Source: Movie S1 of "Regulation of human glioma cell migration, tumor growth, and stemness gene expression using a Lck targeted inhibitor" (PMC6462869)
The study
The authors grow patient-derived human glioblastoma cells together with axons of dorsal root ganglion (DRG) neurons, with or without myelinating oligodendrocytes, to watch the tumour cells meet axons in real time. Elsewhere they test the role of the kinase Lck in these cells.

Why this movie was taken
It is part of the basic description of the co-culture. Glioma cells (called glioma stem cells in the movie legend) were infected with a GFP lentivirus and seeded on purified rat DRG axons; no oligodendrocytes and no inhibitor are mentioned for this movie. Green is GFP, marking the glioma cells; the grey image appears to be transmitted light, in which the axons carry no label. Single panel between black side bars. Images were taken every 10 min over 5 days according to the legend; the file holds only about 307 distinct frames, fewer than that would give, so the exact time per frame is unsure. No clock or scale bar is visible in the first and last frames.

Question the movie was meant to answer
How do glioma cells behave among axons over days, in shape, position and contact with the fibres, and do the axons themselves change?

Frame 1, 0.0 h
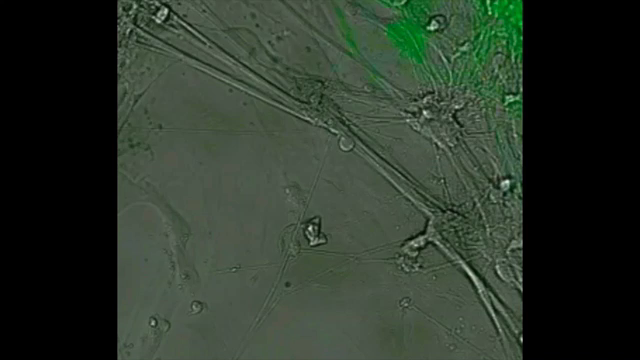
Human glioblastoma cells have been placed on a bed of rat sensory axons, a simplified version of the nerve fibres and white-matter tracts along which gliomas are known to spread in the brain. Purified DRG axons adhere to one another and bundle into fascicles, which carry tension between their anchor points. A glioma cell can use such a fibre as a track, gripping it through adhesion receptors and pulling with actomyosin, and the movie asks whether these cells follow, ignore or rearrange the axons.

At the start the axons already form a network: taut, nearly straight fascicles cross the open substrate, and finer neurites converge on a knotted hub, probably clumped axons with cell bodies or debris. The GFP-positive glioma cells are confined to one corner beside this hub, where they spread broadly over dense fibres. One slender GFP-positive process lies parallel to the fibres leading to the hub, so contact and some alignment exist already, though a single frame cannot show migration. The main fascicle and the open area beyond it carry no clear GFP. A flat unlabelled cell away from the bundles could be residual Schwann cell or fibroblast, or a glioma cell that escaped infection; transmitted light cannot decide.

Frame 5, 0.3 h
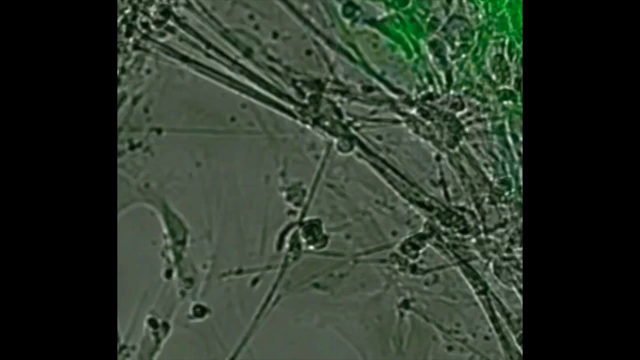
The axon network is mechanically stable over this short interval. The main fascicle, its branch points and the hub keep their positions, and the round cell attached to the fascicle has not moved along it, as expected if adhesion and tension in the bundles are balanced. The fibres have not really thickened: focus has shifted, reversing and broadening their contrast.

The GFP-positive glioma cells still occupy the fibre-rich corner and have not advanced onto the main fascicle. Their slender process beside the converging fibres is now faint, but with the focus change this cannot be read as retraction. A dark, rounded body now stands out near it; whether it arrived or only came into focus is unclear.

One correction: the area I called open is probably partly covered. Faint curved margins and fine striations there suggest very thin, flat unlabelled cells, perhaps residual Schwann cells or fibroblasts, which could also pull on axons or offer glioma cells another surface.

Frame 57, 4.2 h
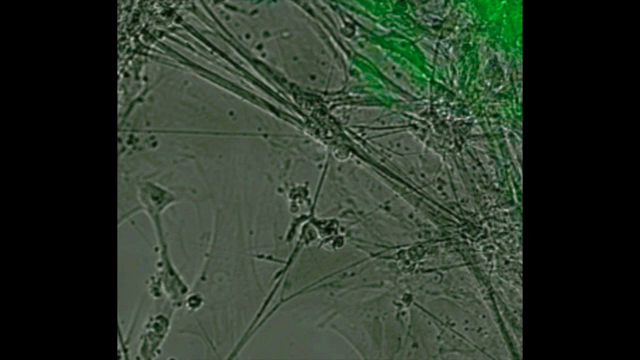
The axon network now proves to be dynamic, qualifying my reading of mechanical stability. A side neurite below the main fascicle shortens steadily from its free end until about 3.5 h, as expected for retraction or reeling-in. A once-faint lower strand becomes a clear, straight branch while the old cross-link fades, probably through axons zippering together and tension being redistributed.

GFP-positive glioma cells have extended toward the strands joining the hub to the main fascicle, lying in streaks parallel to local fibres, which fits axon-guided spreading. Between 3.2 and 3.8 h, a previously straight bundle beside this front bows away from the hub, just as the GFP front broadens next to it, suggesting lost anchorage or a pull. Glioma traction could contribute, but coincidence in place and time does not show it.

The unlabelled cell far from the bundles is motile: its body moves away, mainly between 1 and 3 h, drawing out a thin trailing process. The round cell on the fascicle stays put.

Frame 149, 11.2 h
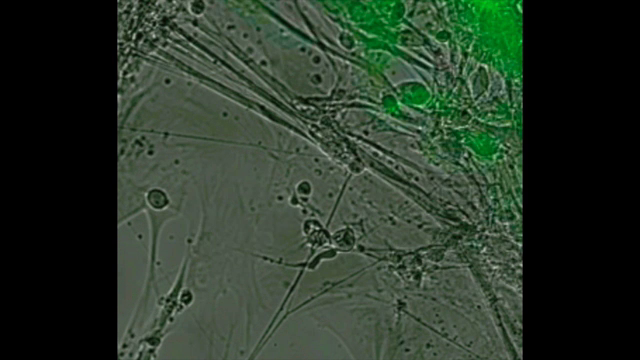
The glioma cells at the front change shape more than they advance. Between about 7.7 and 8.8 h, one GFP-positive streak near the fibres condenses into a compact body. A broader neighbour narrows to a smooth oval by 11.2 h, uncovering the space beside it, and another compact GFP-positive body stands out beyond the knot. Lost adhesion with cortical actomyosin contraction would explain this, whether before division, during repositioning or under stress; no division is seen. GFP still does not line the main fascicle.

The axon network keeps remodelling: the paired strands linking the knot to the main fascicle are lost by 6.6 h. Correcting my "stays put", the round cell shifts along the fascicle together with the side-neurite attachments, so it is probably being carried by sliding or pulled fibres.

The distant unlabelled cell slows and rounds up by 11.2 h, keeping its long processes, possibly entering mitosis. At the branch point, a smooth dark body protrudes after 5.4 h, then swings against the neurites; its identity is unclear.

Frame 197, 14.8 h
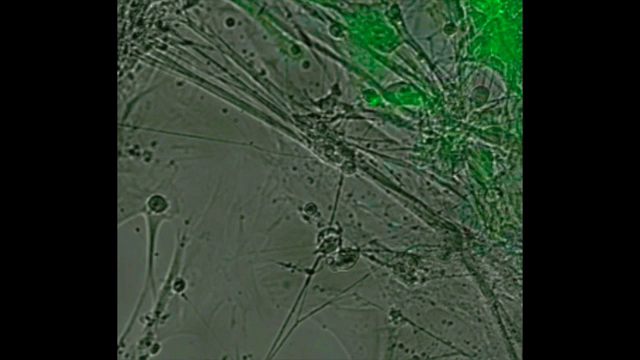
The front glioma cells are becoming mobile again after rounding. The oval GFP-positive cell stays beside its compact neighbour until about 13.6 h, then lengthens into a lens along the fibres. The compact body moves mainly in the last 0.6 h, away from the dense network toward the main fascicle. Renewed adhesion and protrusion could explain both changes, although the compact body could instead be a lobe of the same cell, or carried on a moving fibre. No division is evident, and GFP still does not line the main fascicle.

The dark body at the branch point now looks like a protrusion: it arches by 12.4 h, hangs from one round cell by 13.0 h, then shortens into it by 14.8 h, probably through actomyosin contraction. The round cell on the fascicle and the neurite below it shift together again, supporting passive transport.

The distant unlabelled cell stays round for over 3.5 h without dividing, making ordinary mitosis less likely than I suggested; arrest, stress or weakened adhesion remain possible.

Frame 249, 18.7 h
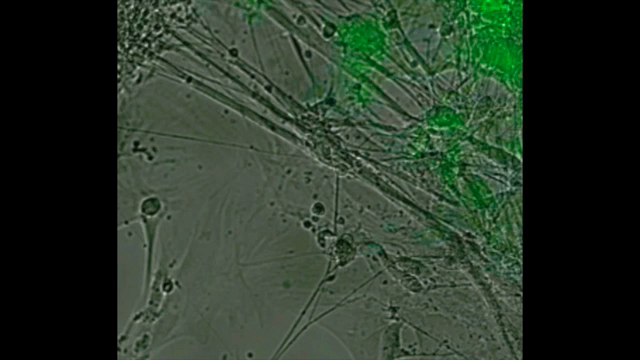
The glioma cells keep moving while staying within the fibre-rich region, and one travels away from the main fascicle. The lens-shaped GFP-positive cell shortens and rounds by 15.5 h, moves to the axon knot mainly between 15.5 and 17.4 h, then settles against it like a cap. Pulling on converging fibres through adhesions and actomyosin would explain this, though shortening axons could also reel it in.

Its compact neighbour stays behind, so it was a separate body rather than a lobe, as I had allowed. This body loses its smooth outline by 18.7 h, becoming a dim, ragged patch near the broad GFP-positive cell, which suggests respreading; breakdown is also possible. In the last 0.6 h the GFP streak along the hub-side fibres shrinks back, so advance and withdrawal coexist.

At the branch point, the short side spur disappears between 15.5 and 16.7 h as the junction shifts, consistent with retraction or reeling-in. One attached round cell becomes smaller and darker, possibly contracting or dying. The distant cell remains round and undivided, further weakening ordinary mitosis.

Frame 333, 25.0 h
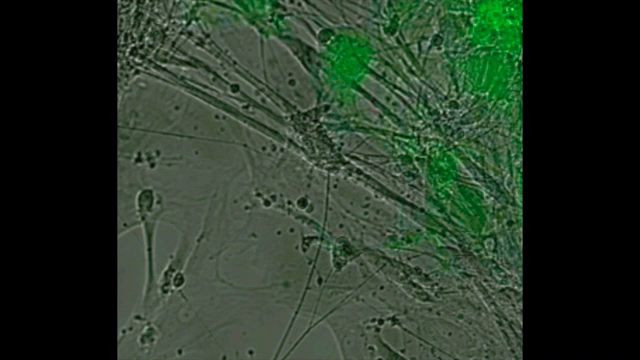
The glioma cells are crossing territory rather than settling. GFP reaches the main fascicle and by about 19.9 h lies on its far side, forming a broad streak toward the branch point by 21.9 to 22.9 h that is thinner by 25.0 h. A process probing across the axons and partly withdrawing would explain this, but whether it grips the fascicle or passes under it is unclear. Faint GFP has reached the branch-point cells by 24.0 h, so this probing extends to a single axon beyond the fascicle.

The broad GFP-positive cell compacts, then shifts along its fibres toward the fascicle. The cap-like cell narrows by 20.8 h, slips off the knot, and is indistinguishable by 25.0 h from an enlarged GFP patch on the fascicle side. It probably moved there and spread, although death or lost signal remains possible.

At the branch point, the axon straightens gradually into one line that bypasses the formerly attached cells, now angular, suggesting released adhesions under tension.

The distant cell becomes pear-shaped, then oval by 21.9 h, without dividing, so its rounding was probably not completed mitosis.

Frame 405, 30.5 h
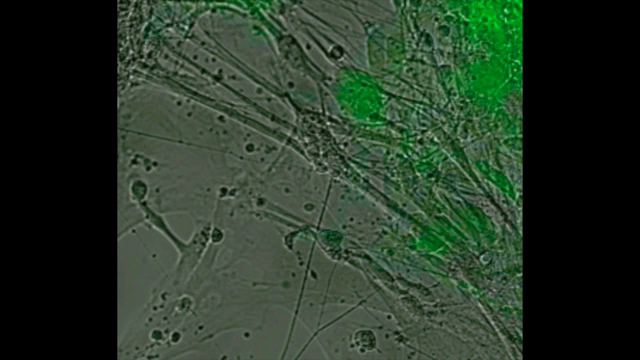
The glioma cells keep using the fibre-rich bed as a route, and one now appears as a larger patch on the main fascicle. The compact GFP-positive body slides along its fibres into the dimmer patch beside the fascicle, becoming inseparable from it by about 28.9 h; the patch then fans out and reaches the fascicle with a bright lobe by 30.5 h. Streaks following the fibres suggest respreading along axons, though overlap hides whether this is one cell or two. The broad GFP-positive cell moves steadily toward the fascicle and loses its hazy tail, as if pulling in its rear.

Weak GFP also extends past the fascicle to the branch point, where by 30 h it lies on both sides of the crossing axon, probably as thin glioma processes touching it.

The hub's converging axons gradually loosen, probably through lost anchorage or redistributed tension; glioma traction may contribute, but focus drift could exaggerate it.

Away from the bundles, the unlabelled cell's long process tilts as its far end shifts with a moving neighbour, suggesting that they are attached. Another unlabelled cell comes into view, becoming round and lumpy from 28.6 h, possibly blebbing and dying.

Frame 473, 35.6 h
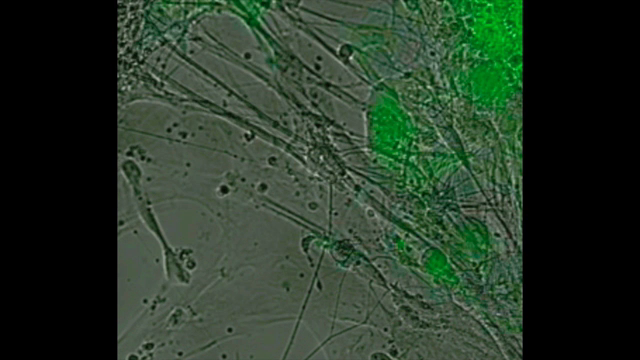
The axon bed is being gathered and pulled as the glioma cells shift within it. The broad GFP-positive cell lengthens, while a clear gap opens beside it from about 33 h. The bed's margin becomes a smooth, inward-curved edge and fibres span the gap, as expected under tension. Nearby axons converge into a star-like focus. Glioma actomyosin may drive this, but axon or unlabelled-cell contraction could instead carry the GFP-positive cell along.

The overlapping GFP patches beside the main fascicle resolve into two rounded bodies by about 31.4 h; the brighter then slides along the fascicle. Two bodies had met there earlier, so no division need be assumed.

At the branch point, the axon bends progressively, by about 20° at 35.6 h, at the cell cluster as the cluster shifts sideways. It therefore remains, or has again become, attached, correcting my suggestion of release. Faint GFP lies on this bend throughout, so a glioma process may be pulling the axon; the unlabelled cells there could equally do so.

The distant unlabelled cell stretches into a spindle. The lumpy cell smooths into an oval and moves toward the edge of view, weakening my suggestion of death.

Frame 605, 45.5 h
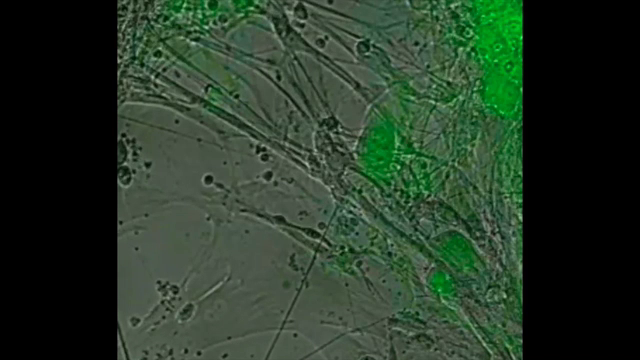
The branch-point axon is tugged first one way and then the other before it is freed. Its bend relaxes by 38.9 h, but at 39.5 to 40.7 h the axon is kinked by about 20° to the opposite side, then returns to nearly one line by 42 h. By 45.5 h it runs straight past the ragged remains of the cell cluster. Faintly GFP-positive processes touch it and spread beside it throughout, so glioma pulling is possible, though the collapsing unlabelled cells could also load it. Nearby side branches are lost, while a parallel neurite gains dark swellings, perhaps axonal beading or cells on it.

Glioma cells also colonise a second hub, where the main fascicle's strands fan together at their far end. GFP covers less than two-fifths of that region at 37 h but over half at 43 h, and a faint sheet spreads from it along the strands by 45.5 h.

The broad GFP-positive cell drifts toward the main fascicle with the bed's curved edge; active traction and passive carriage both remain possible. The two rounded GFP-positive bodies draw close but stay distinct, supporting two cells.

The distant spindle persists until 42.2 h, then loses its far anchorage by 43.9 h, suggesting rapid rear retraction.

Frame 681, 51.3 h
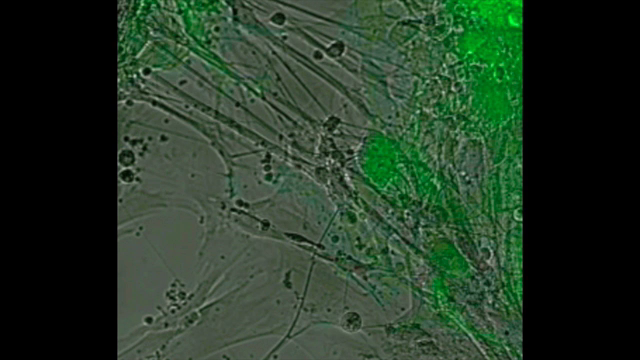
A glioma cell at the far hub reaches across the main fascicle, and an axon strand comes away with it. Its GFP-positive process crosses by 46.6 h with fine, filopodium-like branches, carries a brighter tip beyond the fibres at 47.9 to 48.6 h, and reaches the swollen parallel neurite by about 49.9 h. From about 47.5 to 48 h, just as the process crosses, the outermost strand peels off the fascicle along the same path. By 51.3 h it is bowed out by more than the fascicle's own width. This fits a pseudopod gripping an axon and pulling it by actomyosin contraction, although the process itself may form the lower, faintly GFP-positive part of the link. Axons in other cultures unzip when tension exceeds their mutual adhesion (PMC5478281).

The brighter rounded cell elongates along the fascicle after 48.4 h, as expected for renewed adhesion and contact guidance. The broad glioma cell extends a lobe across the bed by 47.4 h, then compacts into an oval beside the knot on the main fascicle.

The branch-point axon stays straight until 50.3 h, then kinks where a lower neurite joins it, probably by zippering. A round, granular cell beside that neurite could add load. The distant unlabelled cell flattens and elongates again.

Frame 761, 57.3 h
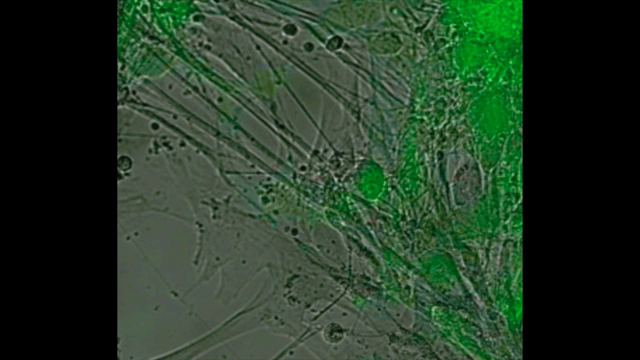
The link between the bowed strand and the swollen parallel neurite gives way. Weak GFP lines this taut link at 53.6 h, and it is gone between 53.8 and 54.0 h, so a glioma process probably formed or lined it and lost its grip. The strand does not snap back: its upper bow persists beyond 56 h, while the whole fascicle shifts toward it by about 5% of the field width between 51 and 57 h. That slow movement suggests a sustained pull on the bundle, with internal friction or the remaining cross-link holding the bow.

Once freed, the swollen fibre shortens toward the glioma-rich bed. The branch-point axon it crosses, still straight at 54.2 h, is bent the same way by 55.4 h and more sharply by 57.3 h, so the retracting fibre probably dragged it. Such retraction would also fit an elongated unlabelled cell, so my identification as a neurite is uncertain; degeneration is possible too.

The GFP-positive oval beside the knot shrinks gradually to a compact body, mostly by 54.3 h, as expected for reduced spreading. The GFP behind it separates into a streak along fibres, perhaps another cell. The lower rounded glioma cell barely shifts, while hub GFP spreads along converging strands.

The distant unlabelled cell and the lumpy bodies beside it leave view by 57.3 h.

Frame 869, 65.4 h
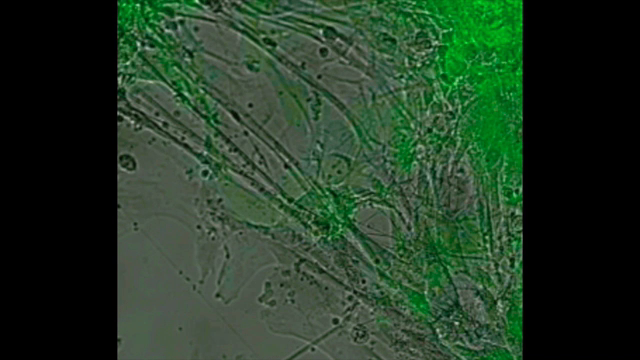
The glioma cell beside the knot closes onto the axons instead of leaving them. Its GFP-positive oval narrows by 60.0 h, with fibres fanning from the side facing the dense bed, and merges with the knot by 61.4 h; the knot and GFP then compact against the main fascicle as a star-shaped focus. Taut fibres and a rounded gap opening beside it, clear by 64.1 h, indicate tension. Glioma actomyosin may gather the axons, but contracting axons or unlabelled cells could pull the cell in.

The lower rounded glioma cell dims and shrinks from 61.4 h, while a GFP streak forms along the nearby fascicle by 64.1 h and condenses by 65.4 h. This may be a cell moving along the fibre, perhaps a different one.

Unlabelled cells remodel too: the distant elongated process disappears between 60.0 and 61.4 h, probably retracting, while above the knot a stretched Y-shaped process gives way to a flat, spread cell with a visible nucleus. Dark swellings along the fascicle suggest axonal beading, though attached debris is possible.

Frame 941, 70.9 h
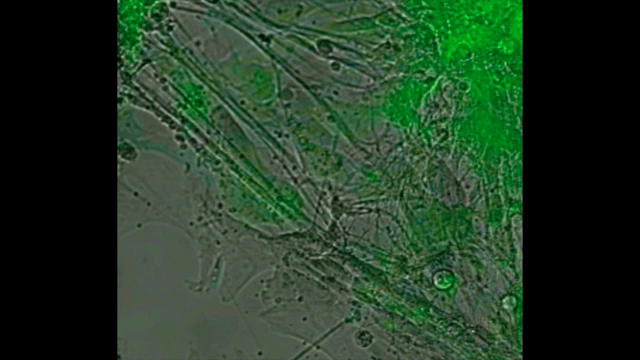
The glioma cell at the knot leaves it and travels along the main fascicle, while the axon focus persists without it. Its GFP still fills the star-shaped focus at 66.3 h, narrows to a wedge beside it by 68.1 h, then stretches along the fibres, away from the dense bed and partly over a faintly GFP-positive spindle already lying there, leaving dark converging strands by 69.9 h. This fits contact-guided migration: the cell probably forms new adhesions ahead and releases those at the knot. The axons stay gathered, so they, or unlabelled cells, can hold this arrangement without the glioma cell; its traction may still have helped create it.

A second GFP-positive cell advances from the far hub along the same fascicle. An unlabelled stretch still separates the two at 68 to 69 h, so they are distinct cells approaching each other.

Nearer the glioma-rich edge, a GFP-positive patch rounds into a refractile sphere between 66.3 and 67.2 h and stays round and undivided to 70.9 h, suggesting prolonged mitosis, or stress and detachment. The condensed GFP streak on the fascicle disperses into dimmer streaks, consistent with respreading. A lobe also extends from the densest GFP mass by 68.1 h and persists.

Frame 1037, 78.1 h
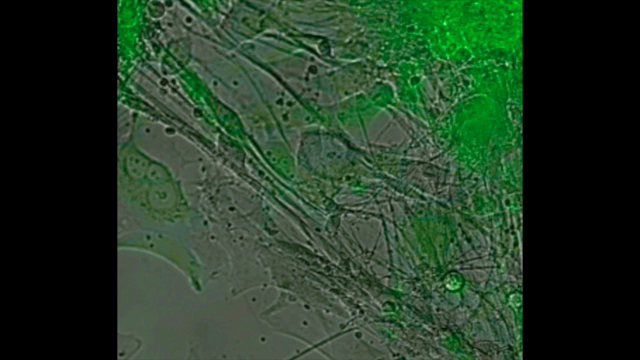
Two glioma cells meet on the main fascicle, and only the hub-side one keeps its GFP. The cell that came from the knot withdraws its GFP-positive rear along the fibres from 70.9 to 74.5 h, with a concave edge stretched between them, as expected for actomyosin-driven retraction. It closes on a dark oval body, probably its nucleus, and its GFP becomes granular and is lost around that body by 76.6 h. Death, leakage or extreme thinning could explain this; no division is seen. The hub-side cell narrows into a spindle by 78.1 h, drawn out along the strands toward the knot, as expected for contact guidance.

The strand tying the knot to the fascicle persists until 76.9 h but is gone by 78.1 h, probably through failed adhesion. Fewer dark swellings remain on the fascicle, favouring attached debris over axonal beading.

Beside the fascicle, a broad, faintly GFP-positive cell spreads in; several nucleus-like outlines suggest multinucleation or overlapping cells. The refractile sphere stays round and undivided for about 11 h, making normal mitosis unlikely.

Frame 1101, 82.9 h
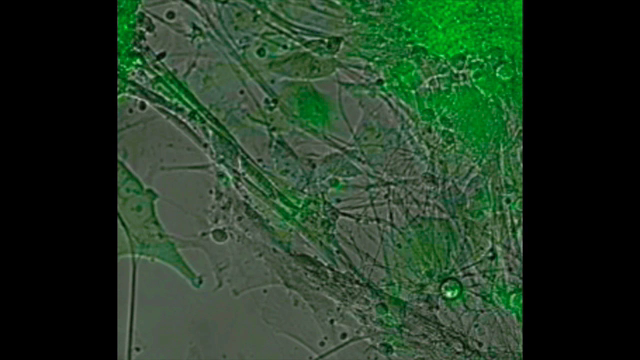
A glioma cell leaves the dense bed and moves into the space toward the main fascicle. Its GFP-positive rear, pressed against the bed's edge until 78.9 h, withdraws between 79.7 and 80.5 h; the cell then travels steadily and compacts by 82.9 h, leaving a gap spanned by thin neurites. Rear release with actomyosin contraction would explain this, but a neighbouring, weakly fluorescent cell shifts the same way and elongates, so shared tension may contribute.

On the main fascicle, the hub-side spindle lengthens toward the knot, its GFP reaching it as fine streaks by 81.3 h. It extends over the stretch that the knot cell had occupied, so the same axons serve as a track in both directions. Overlap with weakly fluorescent neighbours leaves its exact tip uncertain.

The broad cell with several nucleus-like outlines slides toward the edge of view, becoming angular while its tapered process remains extended, as expected for a tensed cell. The GFP-positive cell beside the refractile sphere fans out over fibres, while the sphere remains undivided after about 16 h, making arrest or stress likelier.

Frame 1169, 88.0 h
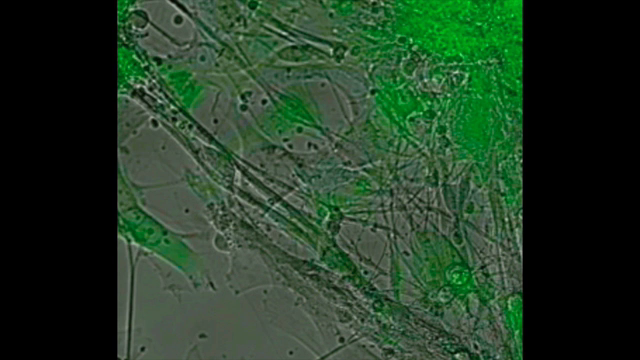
The hub-side glioma cell on the main fascicle changes from following axons to spreading off them. Its GFP lines the fascicle until 84.6 h, bulges from the bed-facing side by 85.5 h, and becomes a ragged-edged fan beside the fascicle by 88.0 h. It probably gained adhesion to the flat unlabelled cells or substrate there, so fascicle guidance is reversible. Some GFP remains near the knot, perhaps on another cell.

The glioma cell that left the dense bed stalls, tapering along fibres back toward the bed before flattening by 88.0 h, as expected if rear attachments hold it. The broad cell at the edge of view becomes a narrow spindle between 87.2 and 88.0 h; its pointed process had already become a blunt, frayed end, consistent with released adhesions leaving retraction fibres.

A short side neurite thins and lengthens toward that broad cell between 84.6 and 85.5 h, through growth or pulling. The refractile sphere remains one round, GFP-positive body about 21 h after rounding, although its rim softens by 88.0 h. The ring-like body beside it carries little GFP, so it is not clearly a daughter cell.

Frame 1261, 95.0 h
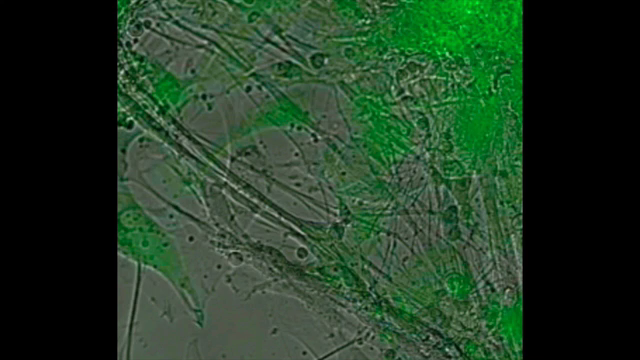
The glioma cells now pull inward between their attachments rather than simply spreading. The fan beside the main fascicle keeps a ragged edge until about 92.7 h, then compacts against the axons into a smoother body by 93.8 h, so its spreading off the fascicle was brief. The stalled glioma cell becomes a crescent by 93.8 h, with a GFP-positive arm reaching the fascicle and a smooth concave edge above a rounded gap. Actomyosin tension between separated adhesions would explain this shape, though a second, weakly fluorescent cell may form the arm.

The broad cell at the edge of view regrows a pointed process by 91.5 h and lengthens it away from the fascicle, so its frayed end was a pause in extension. The short side neurite near it is lost by 90.4 h, while the linked strands on the fascicle draw together, probably by zippering. Hub-side GFP largely fades or leaves view.

The refractile sphere is still one round GFP-positive body about 28 h after rounding, so neither division nor lasting respreading has followed; arrest or stress fits best.

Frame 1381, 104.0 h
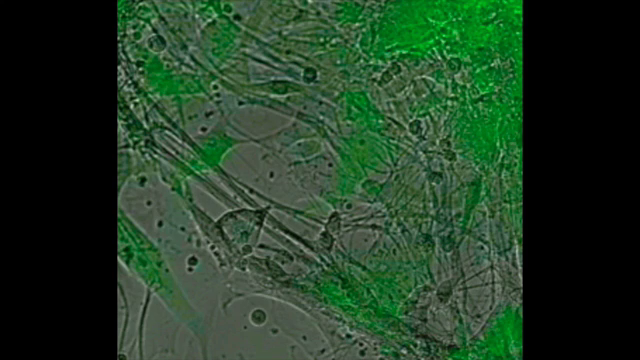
The stalled glioma cell resolves its two-sided pull by letting go of the dense bed. Its crescent persists to about 98.0 h, then its bed-side arm retracts by 99.5 h, leaving a GFP-positive triangle that moves steadily to the main fascicle and spreads onto it by 104.0 h. The fascicle-side adhesions probably held while the others failed under actomyosin tension. The GFP-positive body and arm move together, favouring one cell over a separate arm-forming neighbour.

A dark-rimmed cell with little or no GFP appears to cross the fascicle: its ruffled edge loops over the fibres by 98.0 to 99.5 h, becomes an oval on the far side by 101.0 h, then is drawn into points between attachments.

The refractile sphere still holds GFP at 99.2 h, dims by 99.9 h and by 101.0 h is a smaller, GFP-free ring from which dark fibres radiate. GFP leaking from a dying cell fits this better than division or departure, because a shrunken remnant stays in place. Nearby, a compact GFP-positive patch forms by 98.0 h and spreads along the fascicle late. The edge cell narrows into a long spindle.

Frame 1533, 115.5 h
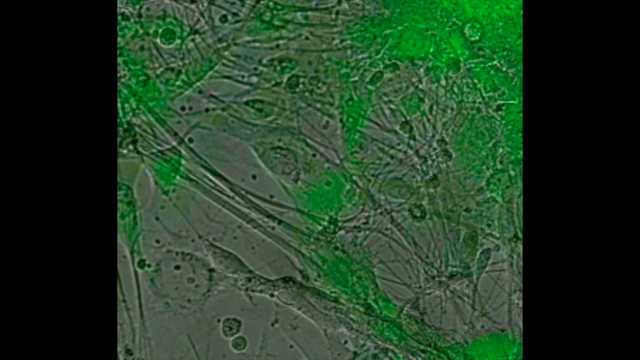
The glioma cell that released the bed crosses the main fascicle, then pauses. Its GFP-positive triangle spans the strands at 105.9 h, lies mainly on the far side by 109.7 h, and then moves little while compacting to a point. It probably gripped successive strands as its bed-facing rear retracted, so axons can be stepped across as well as followed.

The elongated GFP mass at the bed margin separates by 111.6 h into a streak that stays behind and a compact body that reaches the fascicle beside the knot, favouring two cells over one. Farther along, the GFP fan condenses and draws out along the fibres.

The dark-rimmed cell shrinks between the strands by 107.9 h and flattens by 109.7 h. A thin, ragged sheet, probably the same cell respreading, appears beyond the granular cord by 111.6 h. The cord then parts from the fascicle, its hub-side end, the one farther from the knot, thinning to a thread, as expected if that cell's bridging adhesions released. The edge cell withdraws its long process by about 111.6 h.

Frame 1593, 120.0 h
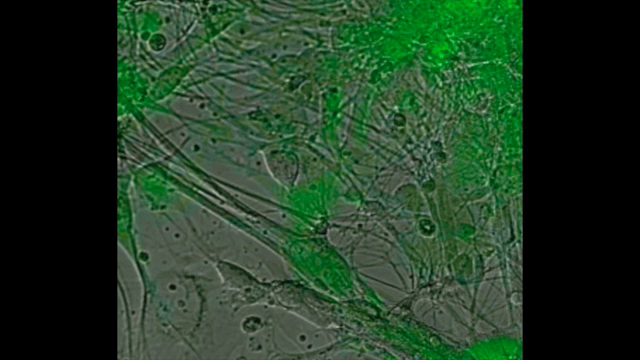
The glioma cells end the movie still switching between spreading and spindle shapes on fibres. The cell that crossed the main fascicle stays on its far side, but its point blunts between 117.0 and 117.7 h and it becomes a dimmer, ragged-edged fan, probably because it has found new adhesions off the fibres. Across the fascicle, a broad, weakly GFP-positive area with a straight, taut edge narrows into a sharply outlined spindle by 118.5 h, as expected if actomyosin contraction pulls in its sides while its fibre-aligned ends hold.

Beside the knot, the neighbouring GFP-positive cell gathers into streaks converging on it, while the fan beyond smooths into an oval along the fascicle. Fibres bow around a widening gap beside them, consistent with glioma traction, though contracting unlabelled cells could contribute. The granular cord's free end shortens, fitting continued recoil after release. The main fascicle survives all five days even as its side connections are rebuilt around it.

